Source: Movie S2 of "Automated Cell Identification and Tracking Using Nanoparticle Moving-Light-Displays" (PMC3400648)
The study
The authors load cultured A549 human lung cancer cells with near-infrared quantum dots (Qtracker 705), which the cells take up into intracellular vesicles. The vesicles serve as point-like light sources, and the authors test whether software can identify and follow cells from these points alone.

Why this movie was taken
It shows one whole field through the time-lapse, as an ordinary image and as the reduced point display. Imaging began 24 h after labelling, on a confocal microscope with a ×40 air lens. Left: bright field. Right: a computed map of the same field, not a raw image. Blue points ("binary elements") mark intensity peaks in the quantum-dot fluorescence, taken as the centres of loaded vesicles; some may be noise. Red points are centroids of clusters of blue points found by k-means clustering; each is meant to stand for one cell. Axes are in µm; the field is about 336 × 256 µm. Frames are 5 min apart; the printed clock runs from 5 to 2400 min (40 h).

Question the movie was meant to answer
What do the cells and their point clusters do over the recording, and how does the computed map compare with the bright-field view?

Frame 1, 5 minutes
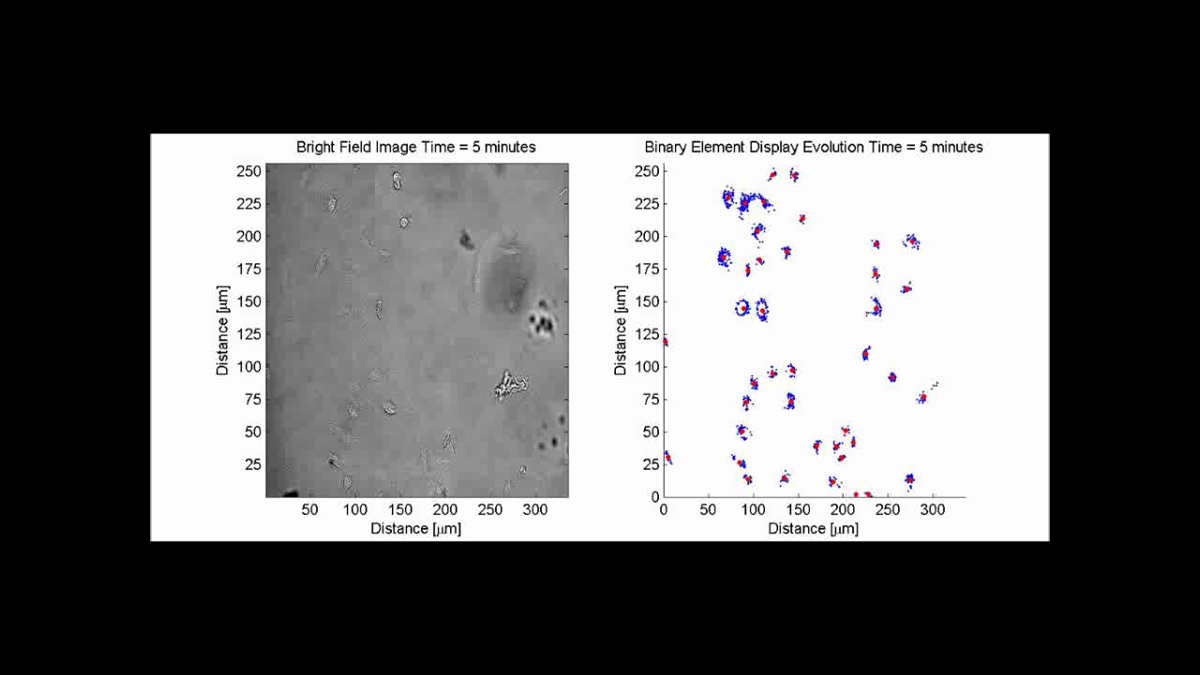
These are A549 cells, adherent lung carcinoma cells that crawl and divide on the dish. A day earlier they took up quantum dots, most likely by endocytosis. In other cultured cells such cargo moves along microtubules into late endosomes and lysosomes, which gather near the nucleus. Loaded vesicles should therefore travel with their cell and be shared between daughters at division, without new label being added. The experiment asks whether vesicle positions alone can reveal each cell and its path over 40 h.

At the start the population is sparse, with roughly 40 clusters and wide open gaps, so cells have room to migrate and multiply. Most clusters are compact, about 10 µm across, which probably marks the perinuclear vesicle pool rather than the full cell outline. Two neighbouring cells carry their vesicles in rings around an empty, nucleus-sized centre, as expected if the nucleus excludes them. Near the top, two centroids share one arc of vesicles, so they could be two touching cells or one cell split by the algorithm.

In bright field the thin, spread cells barely stand out, and many clusters have only a faint counterpart. The conspicuous dark clumps have no matching clusters and are probably debris. A single frame cannot show movement.

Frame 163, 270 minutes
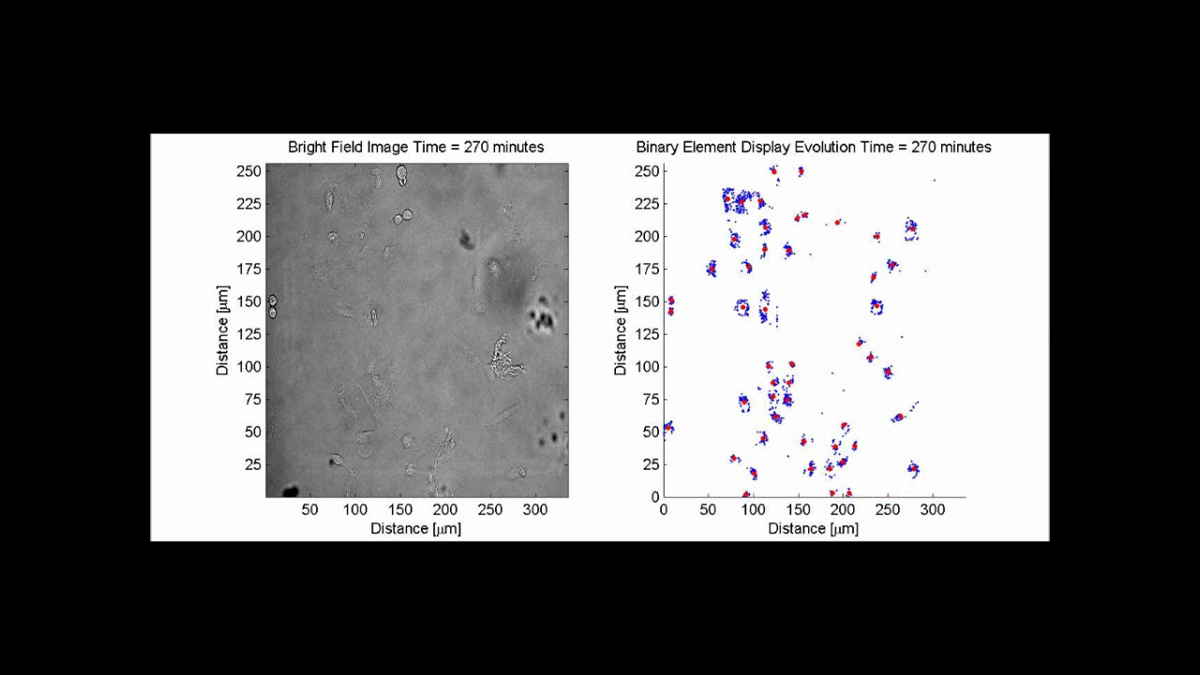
The cells are dividing and crawling, and daughters inherit vesicles already in the mother. In two well-isolated clusters, on the left of the field and right of centre, one group becomes two between 90 and 135 minutes, and the halves move apart. Bright field supports division elsewhere: a cell at the left edge is rounded at 255 and another in the upper field at 250, and each is an adjoining pair with two clusters by 270. A third, left of centre, is rounded at 225, as expected in mitosis, and is a pair with two clusters by 240. A fourth, near the top edge, is an adjoining pair at 230 minutes but keeps one centroid with a few stray points, so the map misses that birth.

Centroids rise from about 41 to 50, but not every addition is a birth: one in the upper gap has few points and no clear cell, so it is probably noise.

Motility varies. A cell on the right travels about 30 µm, roughly 7 µm/h, with points trailing behind it, perhaps vesicles in a retracting tail. The two ring-bearing cells stay put, though one ring elongates and opens, suggesting a change in vesicle distribution or cell shape.

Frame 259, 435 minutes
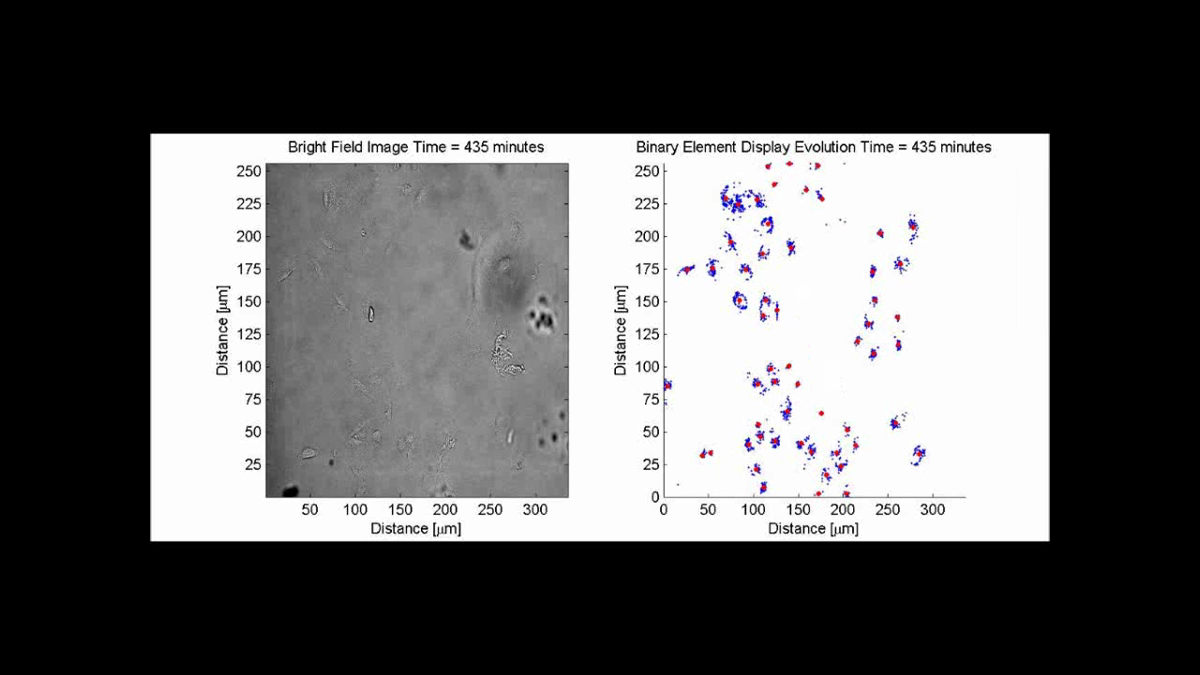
Two more cells divide on the right side of the field. Both round up by 285 minutes, when one cell's ring of vesicles has collapsed into a compact spot, as expected when a mitotic cell retracts and its nuclear envelope breaks down. The other is already an adjoining pair at 295, and the ring-bearing cell is one at 310. By 330 minutes each pair has two clusters, which separate to about 20 µm by 435. In one pair a string of points trails between the daughters, perhaps vesicles in a stretched bridge or retraction fibre. At lower left another cell stays sharply rounded from about 305 to 370 minutes and flattens by 400 among several clusters, so its division cannot be confirmed.

The pairs born earlier respread and disperse. At the left edge, one daughter becomes thin and elongated and crawls about 25 µm inward while its sister leaves the field. The upper pair parts to nearly 40 µm by 330 minutes, then drifts back within about 20 µm, so sisters do not simply keep separating.

Some added centroids probably are not births. At lower left, two centroids travel with what looks like one oval cell, and the elongated ring gains a second centroid while still forming one loop. The earlier centroid in the upper gap vanished by 295, supporting noise; a similar near-pointless one now appears in the lower field.

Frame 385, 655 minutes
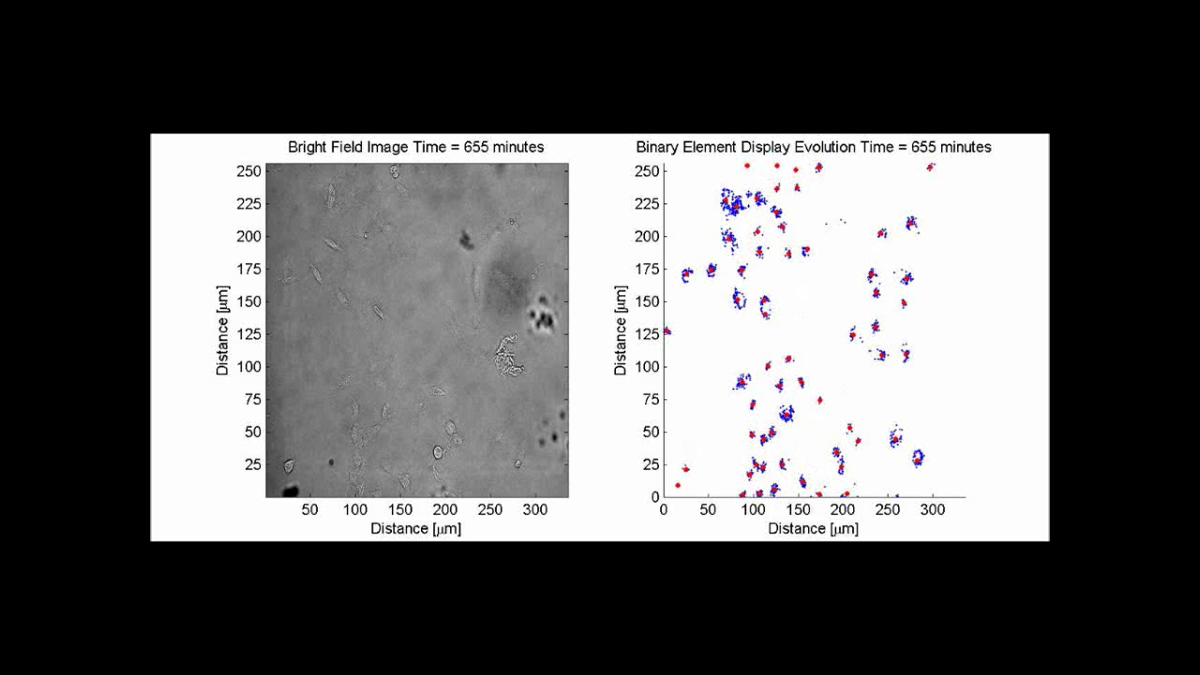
A burst of divisions dominates this interval. Several cells round up in bright field at 580 minutes: two in the upper field and a small group at lower left. By 615 minutes the clusters of at least four have split in two, and by 655 the upper daughters stand about 20 µm apart as they crawl away. The timing may be chance or reflect related cells dividing together. Each division shares out a fixed vesicle load, so daughter clusters are often sparser. Centroids now exceed 60.

Between divisions, cells keep crawling. One climbs about 40 µm along the left edge, and another in the upper field travels about 50 µm, or 11–14 µm/h.

The elongated ring's two centroids stay about 10 µm apart, favouring one oversplit cell. At lower left, the second centroid jumps from one side of the oval cell to an isolated stationary point on the other, so it is a clustering error. At 655, two rounded cells in the lower field may be entering mitosis.

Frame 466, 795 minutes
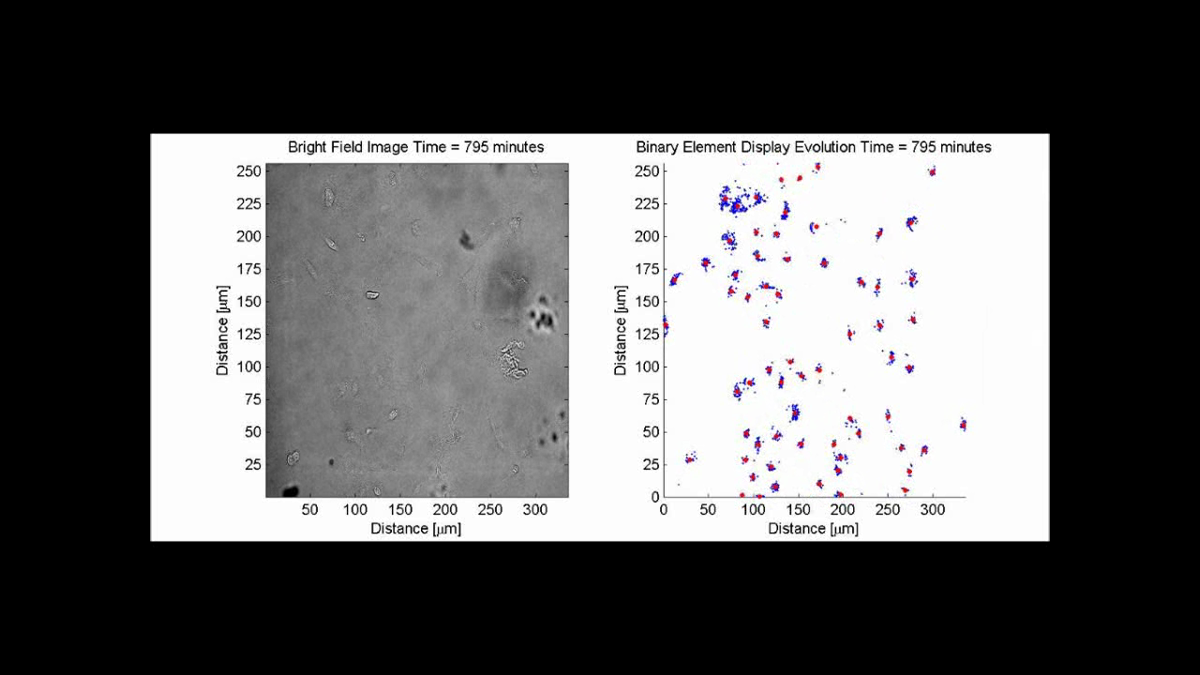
Four cells whose vesicles ringed the nucleus divide one after another. The elongated ring left of centre, with its two centroids, proves to be one cell: it rounds up at 680 minutes and is two bodies by 695, and its daughters' clusters lie about 20 µm apart at 740 and nearly 30 µm at 795. Its ring-bearing neighbour collapses its ring by 740 into a cell with a thin tail, and is a pair with two clusters at 750. At lower right, one cell is rounded at 700–710 minutes, an adjoining pair at 720 and two clusters only by 750; the other rounds at 735 and is paired at 750. The first lower-right pair is nearly 30 µm apart at 795, with points strewn between, possibly vesicles left in a stretched tail.

Of the two lower-field cells I flagged as possibly entering mitosis, one splits by 680; the other already had two clusters, so it had probably just divided.

The map also misses a birth: a sparsely loaded cell at lower left becomes a rounded pair by 700 but keeps one centroid, probably because too few vesicles separate the daughters. Conversely, two clusters left of centre become neighbours because one cell crawls about 15 µm to the other.

Centroids rise only slightly, to about 66, as edge traffic and lost spurious centroids offset births.

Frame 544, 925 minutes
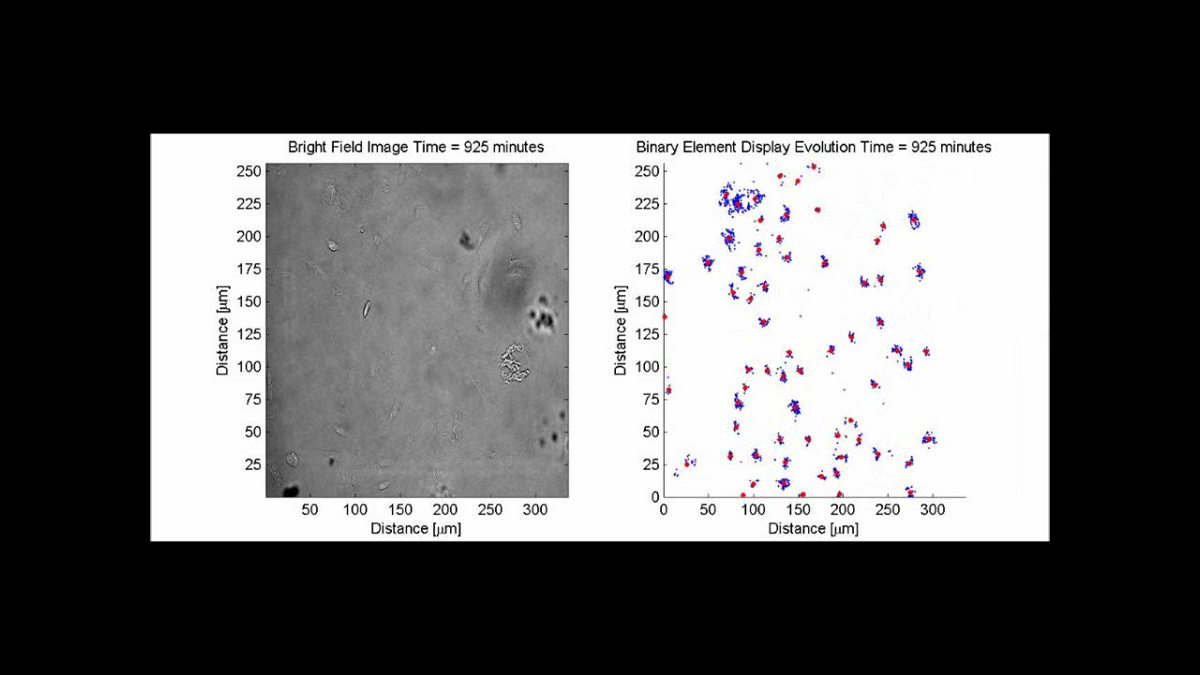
The population is mostly crawling now, with few births. One division is visible at the left edge: a cell there is rounded at 815–825 minutes, its cluster has parted in two by 835, and the daughters are about 55 µm apart by 925, the lower one moving at over 20 µm/h. That is fast for these cells, so respreading may add to the crawl. At upper right a second cell is broad and rounded at 880 minutes; by 890 two bodies lie there and its vesicles form two clusters, about 13 µm apart at 925, so map and bright field agree on this birth.

On the right, two cells each travel nearly 30 µm (about 13 µm/h), one trailing a few points. Two lower-right cells appear to pass close by each other near 840 minutes, where points alone could swap their identities.

A rigid, refractile rod left of centre, about 15 µm long, pivots near one spot without changing shape, and no lasting cluster matches it by 925. It has done so since the start, and a straight column of points stood there when it was upright (260 and 435 minutes) but not at most oblique angles. It is therefore probably debris that scatters light, not a cell. Two cells exit at the top and right, so centroids stay near 66.

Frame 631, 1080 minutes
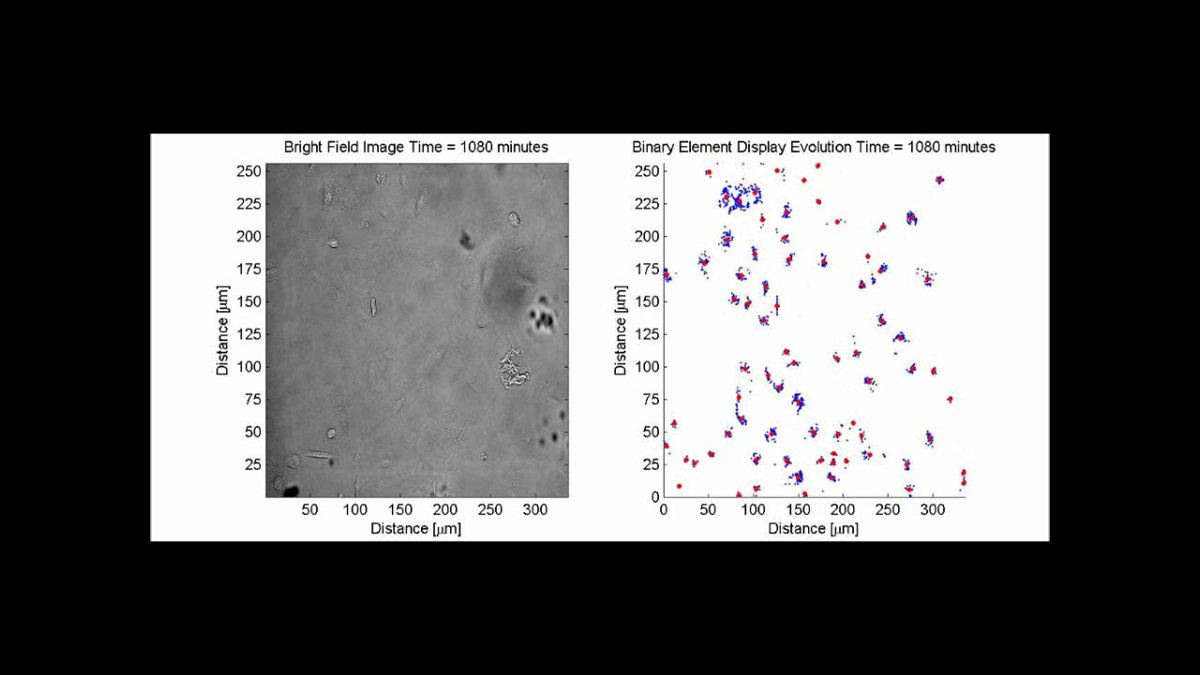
Crawling and traffic across the edges dominate this interval, and I see no clear division. Centroids rise from about 66 to 76, largely because cells enter: one at the upper right by 955 minutes, others from the left and right edges. A rounded cell right of centre at 980 minutes resembles mitosis, but two clusters lie there before and after, so no birth is confirmed.

At lower left, the sparsely loaded sisters paired since 700 minutes are still side by side, and only from about 1000 does the map give them two centroids. The map has thus lagged that birth by some five hours, until the few vesicles lay far enough apart. Beside them a cell stretches into a spindle nearly 40 µm long and crawls roughly 20 µm toward the left edge. Left of centre, another moves downward with a string of vesicles behind it, probably in a stretched tail. Near the centre, a crawling cell briefly gains a second centroid that is gone by 1080, so points left behind probably caused it.

The refractile rod regains a straight column of points and a centroid from about 980, when it stands upright, as expected of scatter from debris. In the upper left, the arc of vesicles seen at the start and the cluster beside it have drawn into one large, nearly closed ring with three centroids; it remains undivided.

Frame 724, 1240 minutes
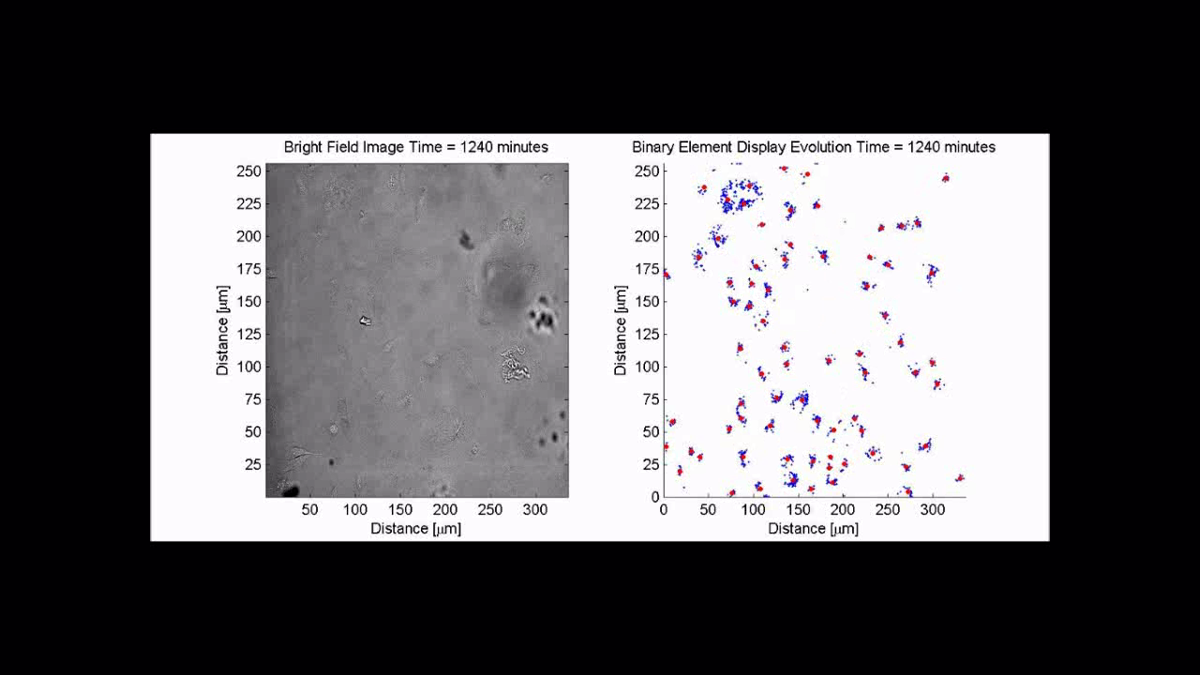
Two cells divide in this interval. Left of centre, a cell rounds up at 1155 minutes and is an adjoining pair at 1160, but its cluster parts only by 1190, so the map trails cleavage; the daughters are about 24 µm apart at 1240. At upper right, a cell becomes sharply rounded by 1190 and two bodies by 1205, its vesicles stretch into two groups by 1215, and the daughters lie nearly 20 µm apart at 1240, respread enough to be faint in bright field.

At lower left, the spindle-shaped cell broadens into a fan and advances about 22 µm leftward (8 µm/h) with a thin tail behind it, the polarity of a crawling cell. The cell with the vesicle string shortens it, probably by retracting its tail. The large ring reopens to about 40 µm but has not divided. It overlies a broad grainy patch in bright field, so it may be one oversized cell, perhaps polyploid, or closely packed cells, since a neighbouring cluster was drawn into it.

The refractile rod's line of points is not lasting. It fades as the rod turns and returns near 1205–1215, favouring scatter from loose debris.

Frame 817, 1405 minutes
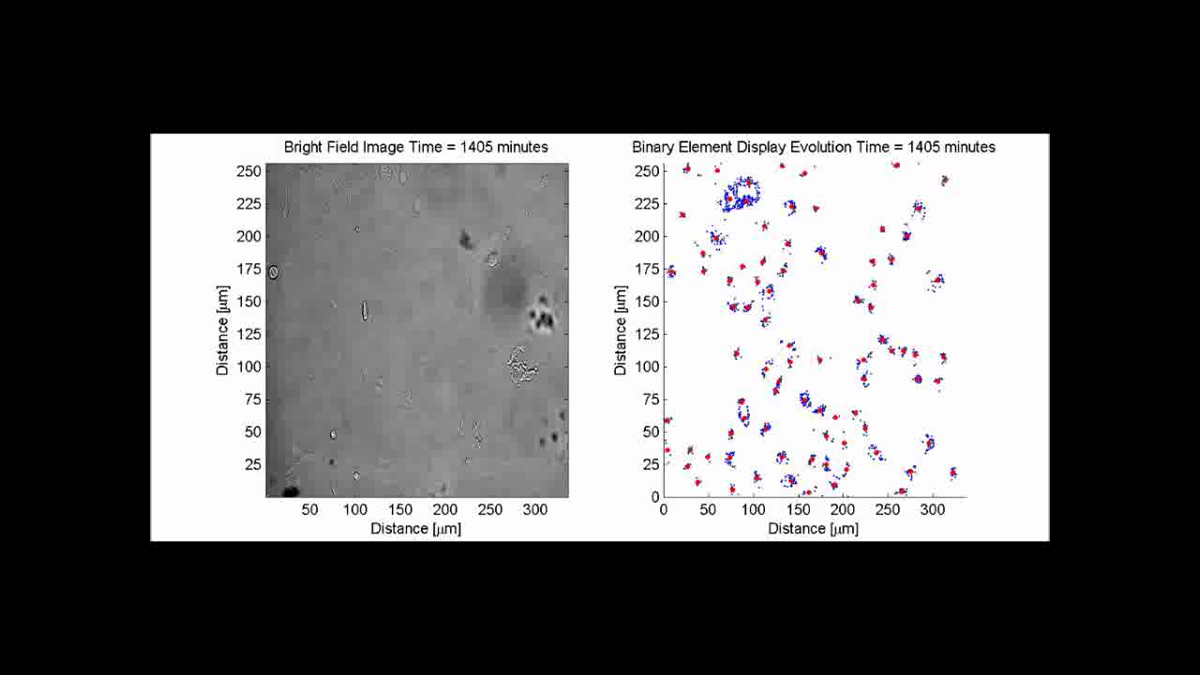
A second wave of divisions runs through the population, and centroids rise from about 73 to 83. It opens in the upper left corner, where a teardrop-shaped cell at 1260 minutes is sharply rounded at 1275 and two bodies by 1295–1325; one daughter crawls downward as a thin process and gains its own centroid only at 1365. Left of centre, a cell rounds at 1290, and by 1325 its vesicles form two clusters, now about 23 µm apart. Right of centre, another rounds at 1325 and is a pair with two clusters at 1335; one daughter then runs downward at roughly 20 µm/h, leaving the pair nearly 30 µm apart. Beside the textured clump, one cluster parts by 1310 and another by 1350; the clump hides the cells, so these births are only probable. A ring-bearing cell lower down collapses its ring at 1350 and splits by 1365.

Near the third, two clusters draw together over a cell that rounds at 1325 and looks paired at 1335, then separate. That could be an oversplit cell dividing or two cells touching; the centroid count records neither.

The large ring clears its centre but stays undivided through this wave. At the left edge, a newly rounding cell may be entering mitosis.

